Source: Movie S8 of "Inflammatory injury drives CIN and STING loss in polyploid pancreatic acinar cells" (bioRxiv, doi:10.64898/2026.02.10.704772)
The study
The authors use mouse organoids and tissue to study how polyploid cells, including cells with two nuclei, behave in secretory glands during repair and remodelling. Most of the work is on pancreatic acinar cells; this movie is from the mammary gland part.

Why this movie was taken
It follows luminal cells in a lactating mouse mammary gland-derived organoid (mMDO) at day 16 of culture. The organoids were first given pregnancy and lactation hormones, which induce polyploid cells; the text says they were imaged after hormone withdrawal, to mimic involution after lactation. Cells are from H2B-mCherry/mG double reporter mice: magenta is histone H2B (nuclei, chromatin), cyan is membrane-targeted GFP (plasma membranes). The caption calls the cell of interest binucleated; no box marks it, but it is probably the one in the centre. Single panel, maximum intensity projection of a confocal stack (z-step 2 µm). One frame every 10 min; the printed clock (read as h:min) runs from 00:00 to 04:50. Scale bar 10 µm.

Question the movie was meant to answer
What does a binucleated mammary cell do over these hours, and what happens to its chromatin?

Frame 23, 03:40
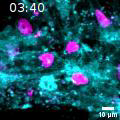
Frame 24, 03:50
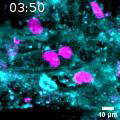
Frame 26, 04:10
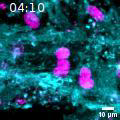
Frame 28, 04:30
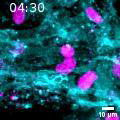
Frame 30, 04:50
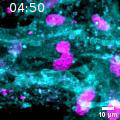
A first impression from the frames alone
Two of three anaphase chromatin sets come back together, probably renewing binucleation. Seen: all three sets move apart to 03:40. By 03:50 two close from about 24 to 13 µm, then stay about 12 µm apart for an hour, while the third ends nearly 40 µm from the nearer one. The two that reunite were already the closest-spaced at 03:30 and 03:40. No membrane GFP border resolves between them. Known: furrows between weakly separated poles can fail or regress, and nuclei sharing cytoplasm can be drawn together. Inference: the cell redistributes its genome yet keeps a binucleated daughter, with the shortest pole-to-pole spacing predicting which cleavage fails. Pooling two sets in one cytoplasm could also buffer unequal chromosome shares. Hormone-induced binucleation might therefore persist through a division instead of being resolved by it.

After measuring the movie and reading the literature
Two of three sister nuclei move back together
In one binucleated mouse mammary cell that split its chromosomes three ways, two of the three new nuclei moved back against each other and stayed close for an hour, but the movie cannot show whether they share one cell or are simply neighbours.

The test that would decide this, whether a membrane or midbody lies between the paired nuclei, cannot be run on the posted projection. What follows rests on one division in the only mammary movie.

The central cell enters mitosis with two abutting nuclei, forms a Y-shaped plate at 03:20 and pulls its chromatin into three sets. The first reader described the rest correctly. The left and top sets separate to 23.5 µm at 03:40, return to 12.2 µm at 03:50 and stay 10-13 µm apart to the end; the third ends 38-49 µm from them. Field shift is at most half a pixel per frame, so drift is not the cause.

One reading is that the furrow between the left and top sets failed, leaving one binucleated and one mononucleated daughter. In seven of seven frames no membrane ridge brighter than the top nucleus need be crossed between them, whereas a ridge towards the third nucleus is found in four of seven. But the test misses that accepted border in the other three, and the border includes a bright band of neighbours. Other measurements go against sharing: a straight line between the pair shows excess membrane signal in two of seven frames, and membrane signal over the top nucleus is about two to three times that over its partner in all five frames from 04:10, as if a cell edge or a different overlying cell were present.

Nor is coming back together a sign of failure in itself. In bipolar Movie S1 the sisters close from 21 to 16 µm and their outlines then merge. In tripolar Movie S2 two of three nuclei approach to 57% of their maximum distance, more slowly; the authors describe such divisions as giving three daughters. In bipolar Movie S4 the daughters stay apart with a lasting midbody. I put failed cytokinesis at somewhat below even odds.

That the shortest pole spacing predicts which cleavage fails rests on one cell and a 2-4 µm margin, and is dropped, as is buffering of chromosome shares.

The paper cites this movie only for multipolar reductive mitosis. Fig. S6 does not show this cell; Fig. S3A shows furrow regression in a pancreatic cell. The nearest paper opened reports tripolar mitosis with cytokinesis failure in human mammary MCF10A cells, and incomplete multipolar mitosis is a listed source of binucleated cells elsewhere. What would be new is only the setting. The practical point is a caution: three anaphase sets do not by themselves prove three daughter cells.

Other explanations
(1) Complete or late-abscising cytokinesis, two separate daughters respreading against each other, about 40%. For: re-approach in bipolar S1 and tripolar S2, a type of division the authors describe as giving three daughter cells; green difference between T and L; line excess in 2 of 7 frames. Against: no ridge resolved in the minimax test; very fast approach. (2) Overlap of nuclei lying at different depths in separate cells, about 15%. For: projection; green difference. Against: spacing of 10-13 µm kept for an hour while the pair turns. (3) Drift or a tracking swap: rejected, shift at most 0.5 px, all three sets followed in every frame.

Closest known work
Nearest: PMC13325660 (opened): spontaneous tripolar mitosis in human mammary MCF10A cells; about 75% of the non-chaotic tripolar progeny are polyploid, attributed to cytokinesis failure during or after tripolar mitosis, with live imaging. Same: mammary epithelium, tripolar, failed cytokinesis. Differs: human cell line. PMC5355243 (opened): live imaging lists "incomplete multipolar mitoses" among three origins of binucleated daughters; bronchial and mesothelial lines under asbestos. PMC2289843 (opened, passages): a tetrapolar metaphase ending in three daughter nuclei in a cultured line. PMC4844753 (opened): lactating alveolar cells become binucleated by failed cytokinesis and are cleared by apoptosis within 48 h of involution. A recalled paper on multipolar mitosis with incomplete cytokinesis (Gisselsson 2010) is a lead only; it could not be found or opened. Left as new: only the setting, one hormone-induced binucleated primary mouse mammary organoid cell after hormone withdrawal.

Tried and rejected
Integrated H2B as DNA content: saturated projection, unusable. Straight-line GFP border test: fails on the parent control in several frames (up to +88), and went against a shared cell in 2 of 7 frames. Minimax path: misses the border to the third set in 3 of 7 frames, so its negative is weak. Absolute distances in S2: the printed bar (10 µm by caption) and Fig. 2A (20 µm) may disagree, so only the ratio is used. Shortest spacing predicts failure: n = 1, 2-4 µm margin, dropped. Buffering of unequal chromosome shares: no measurement bears on it, dropped.

